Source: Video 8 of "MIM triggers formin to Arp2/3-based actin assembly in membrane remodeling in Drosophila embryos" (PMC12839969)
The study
The authors deplete or overexpress MIM (missing-in-metastasis) in early fly embryos, in which nuclei divide at the cortex of a shared cytoplasm (syncytial division cycles), and examine the actin cytoskeleton, endocytosis and the shape of the plasma membrane.

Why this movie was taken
It is part of the tests of membrane trafficking. Earlier work showed that the amount of DE-Cadherin at the plasma membrane depends on endocytosis. Living embryos express DE-Cadherin-GFP (gray) from a ubiquitous promoter and are filmed in nuclear cycle 12, from interphase to metaphase. Left: control. Right: mim i, with MIM depleted by an shRNA driven by maternal Gal4. In each half the large panel is a grazing (surface) section; the narrow strips above and to the right appear to be orthogonal (sagittal) views. The printed clock runs from 00:00 to about 10:24 min:sec over 14 frames, about 48 s apart if evenly spaced. Scale bar 5 µm.

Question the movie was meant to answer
Where is DE-Cadherin found during the cycle, and does its distribution differ between control and MIM-depleted embryos?

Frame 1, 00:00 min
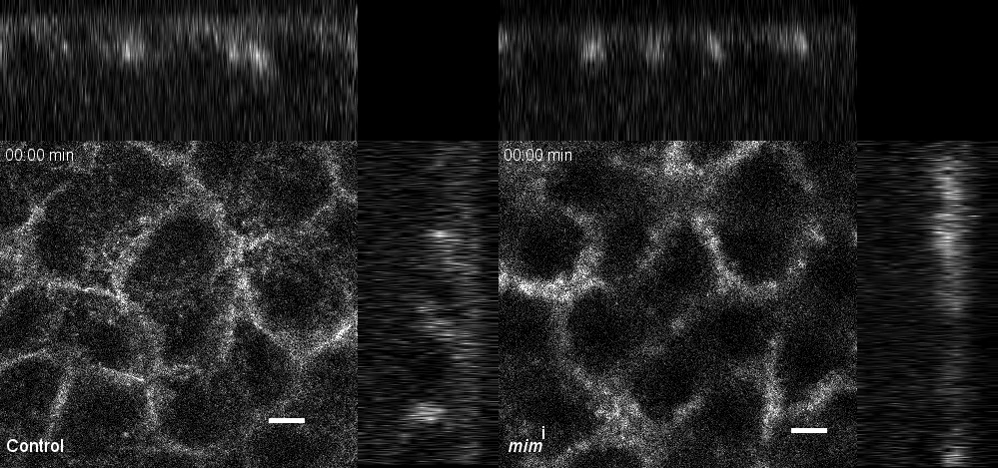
The syncytial fly embryo keeps its nuclei in one shared cytoplasm just under the plasma membrane, and each nucleus organises an actin cap above it. Between caps the membrane folds inward as shallow furrows, which in other work lengthen from interphase to metaphase and keep neighbouring spindles apart, then retract. That growth needs membrane delivered by exocytosis and recycling, balanced against endocytosis. DE-Cadherin is a transmembrane adhesion protein, so its GFP fusion reports both the furrow membrane and the vesicles trafficking it. MIM's I-BAR domain binds and bends membrane and can link it to actin; depleting it asks whether MIM helps set how much cadherin stays on the surface.

Both embryos are in early cycle 12, presumably interphase, with furrows only partly built. DE-Cadherin outlines the territories around unlabelled, dark interiors, and in the side views it sits in short patches close to the surface. The control borders are mostly narrow lines, with grainy signal between them that may include vesicles. In the MIM-depleted embryo cadherin lies in broader, fuzzier bands that fade along some edges, with darker interiors. This could mean ruffled or excess membrane, or cadherin retained there by weaker uptake, but a slightly different focal depth could look similar. Brightness between two embryos cannot settle it yet.

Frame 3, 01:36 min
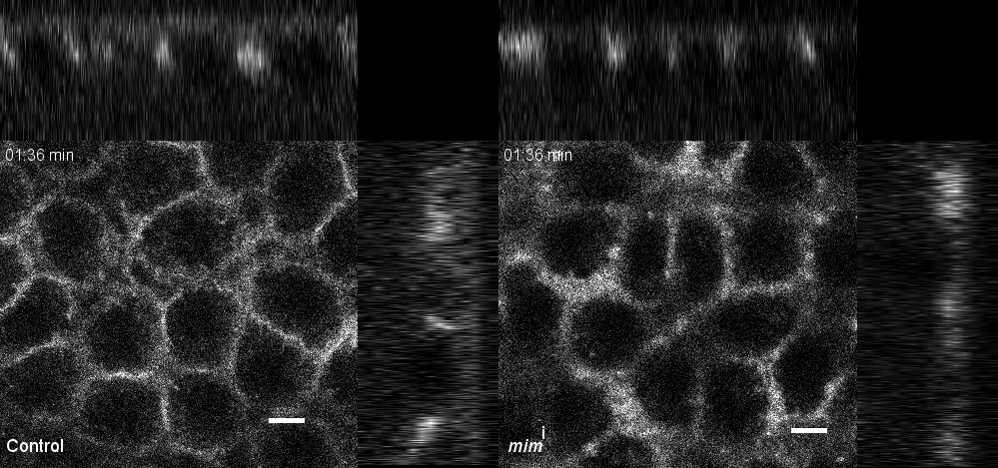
Both embryos are partitioning their cortex more completely, giving each nucleus its own DE-Cadherin-lined territory. In the control, the grain that lay over the nuclei persists at 00:48 but is mostly gone by 01:36, leaving dark, rounded interiors inside nearly continuous borders. Membrane over the caps, with its microvilli and vesicles, may be drawn into the furrows, or the furrows may simply now reach the imaged plane. The side views, where cadherin patches look more distinct but only slightly deeper, fit early furrow growth.

The MIM-depleted embryo also builds new furrows: a diffuse slanted streak straightens into a thin partition between two narrow neighbours, still open at one end. These are probably sister nuclei from the previous division. So MIM loss does not block furrow formation here, yet cadherin still fills broad zones where several territories meet. The darker interiors I noted in this embryo are no longer distinctive, since the control now matches them; timing or focus probably explained that difference.

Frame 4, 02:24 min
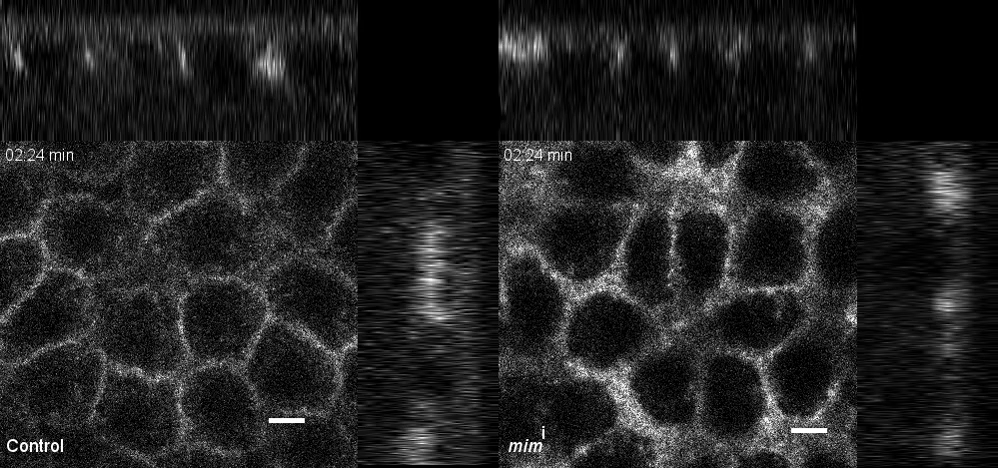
The two embryos begin to diverge in how they arrange cadherin membrane. In the control, DE-Cadherin resolves into slender single borders: the wide patches that filled the gaps between territories at 01:36 are now thinner or only diffuse haze. In the side view its cadherin patches lie somewhat deeper below the surface, so membrane is probably being drawn from a loose apical store into growing furrows, with endocytosis perhaps removing some. The control's overall dimming could be focus or drift, since the whole pattern shifts, so I would not read it as cadherin loss.

The MIM-depleted embryo keeps broad cadherin-rich zones where several territories meet, and its side-view patches remain shallow. Yet the partition between the two narrow neighbours persists as a beaded line reaching further toward its open end, so furrow assembly continues. Persistent wide zones fit excess or ruffled membrane that is poorly internalised or poorly extended into furrows, but static cadherin cannot show uptake directly.

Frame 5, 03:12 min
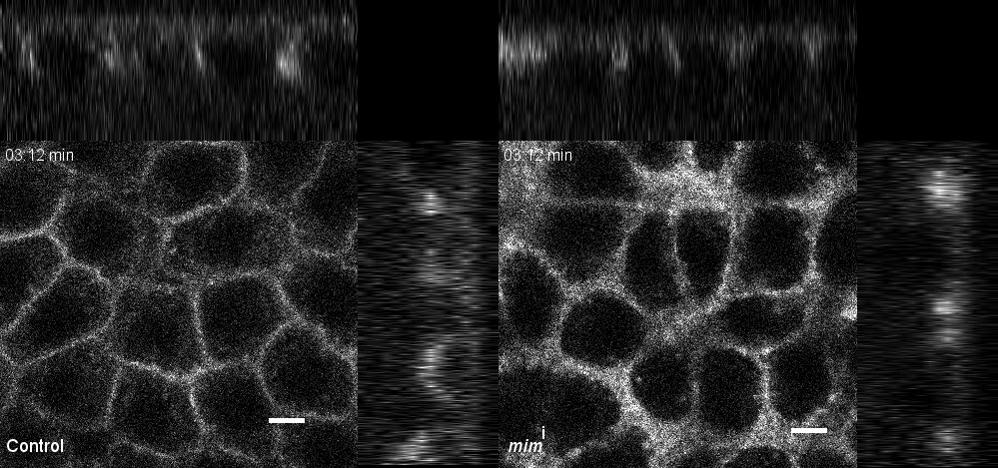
The control syncytium is finishing its furrow network, so neighbouring territories now share single DE-Cadherin borders. The haze that separated several of them at 02:24 has resolved into lines meeting at corners, and the outlines look more polygonal. Probably the advancing furrows have drawn loose surface membrane into sheets, and cortical tension may be straightening them. Their side-view patches are about as deep as before. The shape change in the other side view mostly reflects the embryo drifting, which brings different furrows into the section.

The MIM-depleted embryo also keeps building: the beaded partition between the narrow neighbours now bows and appears to join the membrane at its formerly open end. Yet its territories stay rounded, with cadherin filling the wide corners between them, and its side-view patches remain shallow. Furrow closure therefore seems less affected than the narrowing of cadherin membrane into thin borders. Reduced uptake of membrane would fit, as would poor actin-driven tightening; cadherin signal alone cannot separate them.

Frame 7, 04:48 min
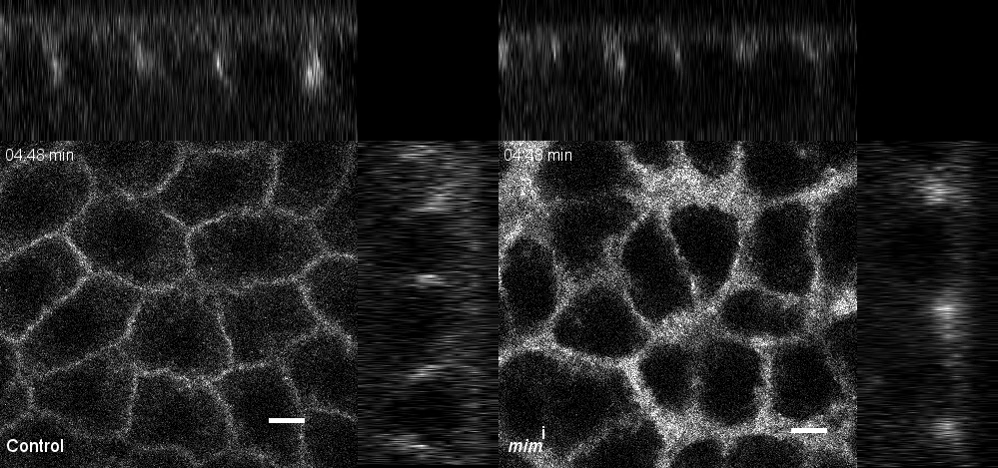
The control embryo has nearly completed its furrow lattice. Single DE-Cadherin lines now enclose almost every territory, and the haze that lingered at a few junctions at 03:12 has given way to borders meeting at corners. In the side view the cadherin streaks reach deeper, which fits membrane still being fed into lengthening furrows.

The MIM-depleted embryo is instead building up cadherin at its junctions. Its broad zones have brightened by roughly a third since the start, over interiors that stay equally dark, whereas control borders have dimmed by about a quarter. In other work DE-Cadherin is internalised mainly in interphase (PMC4359736), so poor uptake would fit. The side-view sections show no matching gain in total signal, so cadherin may only be gathering at this level. The furrows also reshape: the partition between the narrow neighbours tilts as one territory becomes triangular, and a nearby rounded territory turns angular, which argues against a complete loss of cortical tension. Side-view patches remain shallow, and the border around one upper territory is fading, perhaps only from local depth.

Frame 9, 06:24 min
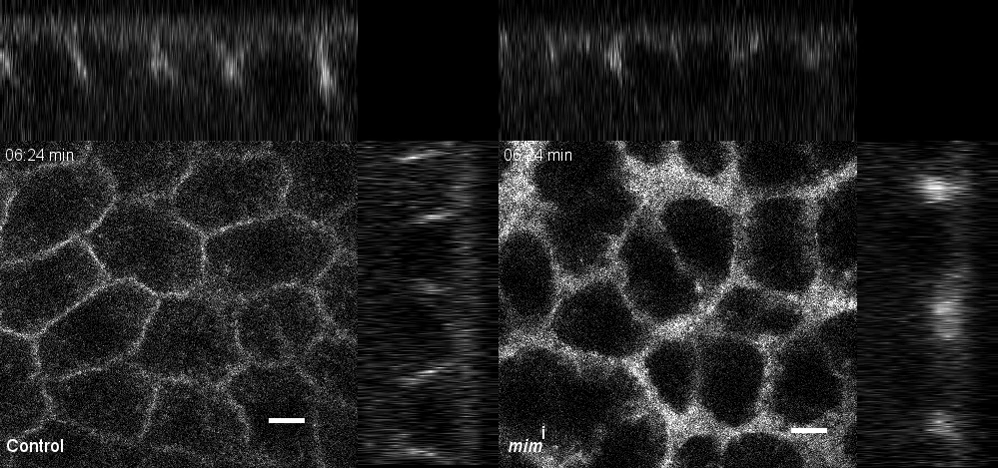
The control embryo is still extending its furrows: in the side view the deepest DE-Cadherin streaks reach slightly further inward, while the grazing section keeps thin single borders. Membrane delivery therefore probably still outpaces removal as the embryo moves toward metaphase. Grainier territories and a few hazy junctions appear as the pattern drifts, so they probably reflect a shifted imaging depth rather than disassembly.

In the MIM-depleted embryo cadherin in the broad junction zones is now at its brightest so far, and the widest zones span about 4 µm against 2 µm in the control. Yet some furrows look less secure. The border above the upper territory I noted at 04:48 has faded until two dark interiors appear joined, already largely so at 05:36, and the partition between the narrow neighbours has thinned, with a bright cadherin spot near its lower end. Because nearby borders stay strong as that border fades, a weak or too-shallow furrow is more plausible than local depth. A small oval territory starts to pinch, with faint cadherin across its middle. Side-view patches stay shallow, so cadherin-rich membrane is present but poorly organised into deep sheets. Whether the spot is a vesicle or a membrane fold is unclear.

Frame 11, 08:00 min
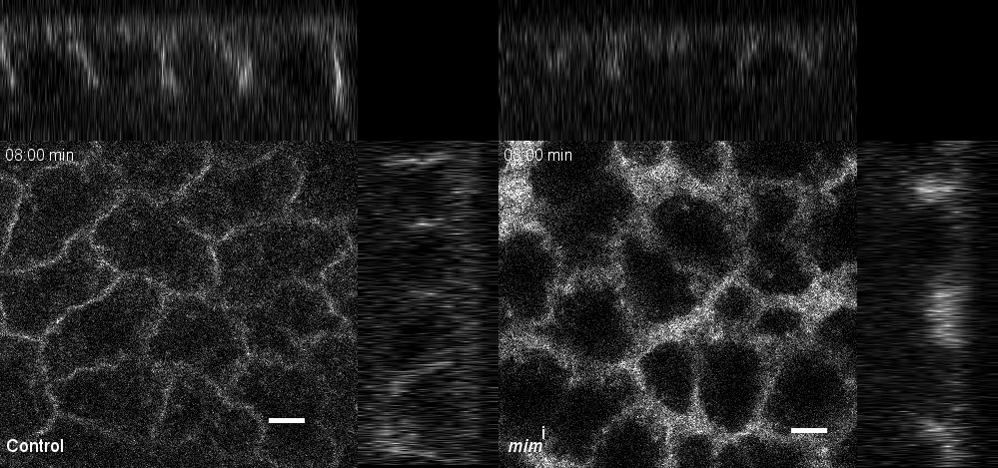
The control embryo now carries its furrows to the greatest depth so far as it moves toward metaphase. In the side views DE-Cadherin forms long, continuous streaks from near the surface inward. In the grazing section the borders stay thin but become wavier, so these membrane sheets are probably pulled less taut at this level, although drift and a changed depth also alter their outline.

The MIM-depleted embryo remodels its broad cadherin zones, which have started to dim, without building comparably deep furrows: its side-view streaks creep inward but reach only about two thirds of the control's depth. The small oval territory that began to pinch at 06:24 is split by 07:12 into two little dark compartments with cadherin-rich membrane between them; a neighbouring territory narrows to an hourglass. Without a nuclear marker I cannot call this division: misplaced membrane folding or bulging surface membrane seems likelier. The partition that carried the bright spot broadens into haze and the spot is gone, whereas the partition in the pair below sharpens. Furrow quality therefore varies locally, and MIM loss does not uniformly prevent thin borders.

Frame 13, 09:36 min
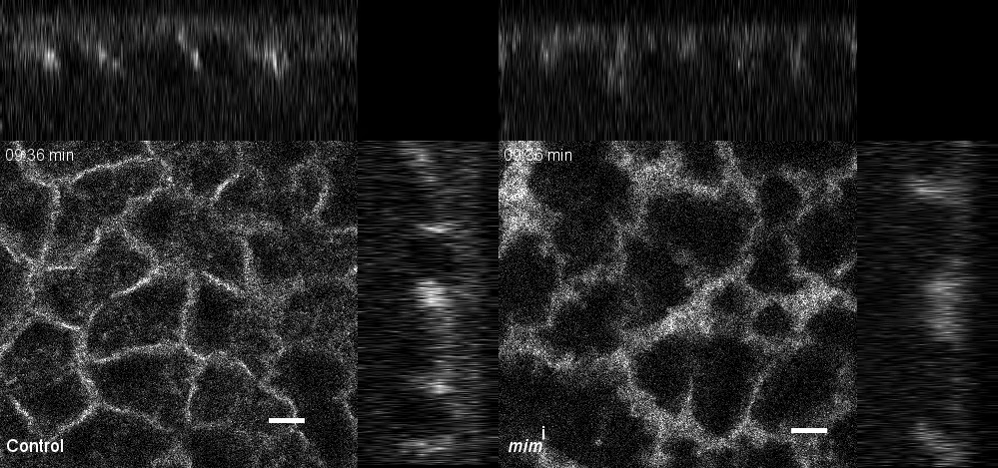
The control furrows have passed their deepest point and are retracting. Most DE-Cadherin streaks are already shorter at 08:48 than at 08:00, although one curved sheet still reaches deep, and by 09:36 they are shorter in both side views, concentrating into compact bright patches. In the grazing section the borders first tauten and brighten, then broaden, with breaks and haze at several junctions and a few small dark interiors between them. In other work furrow retraction begins with anaphase (PMC5786337), so this embryo is probably leaving metaphase. The field also moves about 6 µm between 08:48 and 09:36, bringing different furrows into the section, but their shared shortening makes that an unlikely sole cause.

In the MIM-depleted embryo, partitions are failing locally. The sharpened partition in the lower pair, intact at 08:48, now survives only as a spur, leaving the two interiors joined at one end; its sharpening did not mark a stable furrow. Other interiors at the lower edge also run together, whereas the hourglass territory is now divided by a cadherin band. Broad zones persist though they look thinner. One faint side-view streak matches the control's depth only because the control has shortened; it reaches about two thirds of the control's 08:00 depth.

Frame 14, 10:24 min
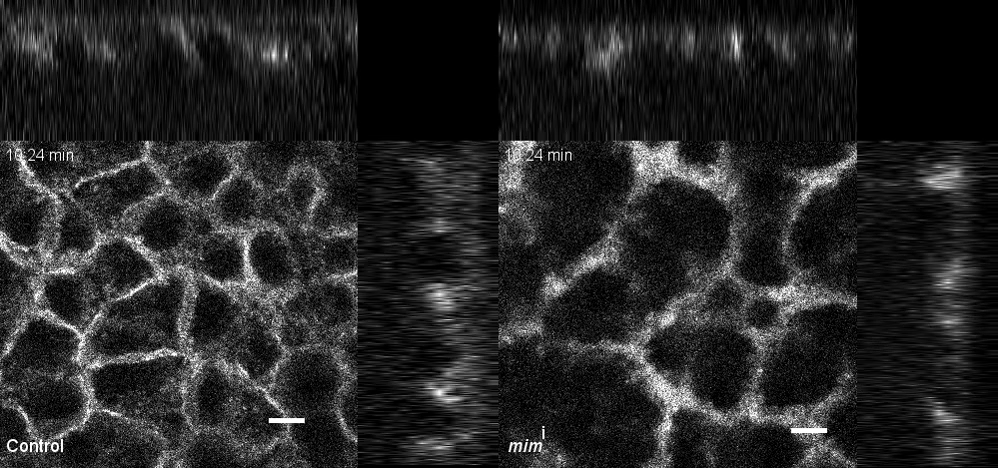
The control embryo appears to be reorganising its cortex on top of the old furrow lattice. Many DE-Cadherin borders brighten, broaden or double, and small rounded interiors with grainy rims appear inside former territories, some paired across a border, while central territories stay large and angular. Side-view patches are shallower again and hazier. Furrow retraction with new daughter caps starting to form fits best; a more apical imaging plane could add to the look of the grazing section but would not shorten the furrows in the side views. Without a nuclear marker the stage is uncertain.

In the MIM-depleted embryo, more partitions disappear. The one between the upper narrow neighbours, which formed early and has been hazy since 08:00, no longer separates them, and they share one large rounded interior. The spur in the lower pair is nearly gone too, and the interiors already joined at the upper and lower left remain so. The cadherin band dividing the hourglass territory has also vanished, so that separation was transient. Remaining borders brighten into thick bands around larger, rounder interiors, and the side-view streaks become compact and shallower, as in the control. Cadherin-rich membrane thus persists while separation fails locally, probably because it is poorly internalised or organised into furrows, though normal retraction may contribute.

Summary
The syncytial embryo separates nuclei that share one cytoplasm by folding plasma membrane inward between them. In other work, furrow length reflects a balance of membrane delivery, uptake and actin-based organisation. At 00:00 both embryos have shallow, incomplete DE-Cadherin-lined furrows. The control replaces hazy, grainy cadherin with slender borders from 02:24, nearly closes its lattice by 04:48, and carries cadherin deepest around 08:00. Most streaks are shorter by 08:48 and all by 09:36, which fits retraction beginning at anaphase, as known from other work (PMC5786337). At 10:24 small, partly paired territories appear among the older borders, probably new daughter caps, so the control seems to run past metaphase.

The MIM-depleted embryo also builds and reshapes furrows, but its broad cadherin-rich zones brighten by about a third up to 05:36, while control borders dim by about a quarter. Its furrows deepen slowly and reach only about two thirds of the control's depth. One upper border is largely lost by 05:36, and both followed pairs have merged or nearly merged by 10:24. MIM therefore seems to help organise cadherin-rich membrane into thin, deep, lasting furrows. Reduced endocytosis is one plausible cause, weak actin support another. The paper's companion movies of the membrane marker tGPH show the same direction: furrows form without MIM but reach roughly 0.7 of the control's depth.

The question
DE-Cadherin lies mainly in the furrow membrane, with some diffuse or grainy signal near the surface early on. Its distribution differs: the control concentrates it into thin borders that extend inward (04:48, 08:00), whereas the MIM-depleted embryo gathers it in broad, bright zones, up to about 4 µm across against 2 µm, and keeps most of it shallow. At 00:00 the difference is small.

The movie answers the question of location fairly clearly, but the cause only partly. The timing is suggestive: other work finds DE-Cadherin internalised mainly in interphase and hardly at metaphase (PMC4359736), and a companion movie shows MIM at the cortex in interphase and prophase, then cytosolic at metaphase. But this movie shows one embryo per condition, and drift and imaging depth affect border width and brightness. Without a nuclear marker, stages cannot be matched, and the MIM-depleted furrows retract later than the control's. The brightening is seen in one plane, without a matching gain in the side views, so total surface cadherin is not established, and endocytosis is not measured.

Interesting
1. In the MIM-depleted embryo, neighbouring territories merge (one by 05:36–06:24, others at 09:36–10:24). Lost barriers might let spindles or nuclei collide, as when furrows break in embryos lacking Bitesize (PMC10153138); blocking dynamin also removes about a quarter of metaphase furrows (PMC4359736). I am fairly confident of the merging at this depth, but not that the furrow is lost at all depths. Histone and microtubule markers with full z-stacks, plus a MIM rescue, would test this.

2. One small territory in that embryo pinches from 06:24 into two tiny compartments by 07:12, and two small compartments remain at 10:24. They could lie above a nucleus that has left the cortex, or be membrane folds without nuclei. Confidence is low; nuclear and centrosome markers would decide.

3. At 10:24 the control keeps some long, strong cadherin borders while small interiors appear beside them. Old furrow membrane might template or supply the next set of furrows. Confidence is low to moderate, because focus may contribute. Photoconvertible cadherin, marked in old furrows and followed into cycle 13 with and without blocked endocytosis, would test reuse.

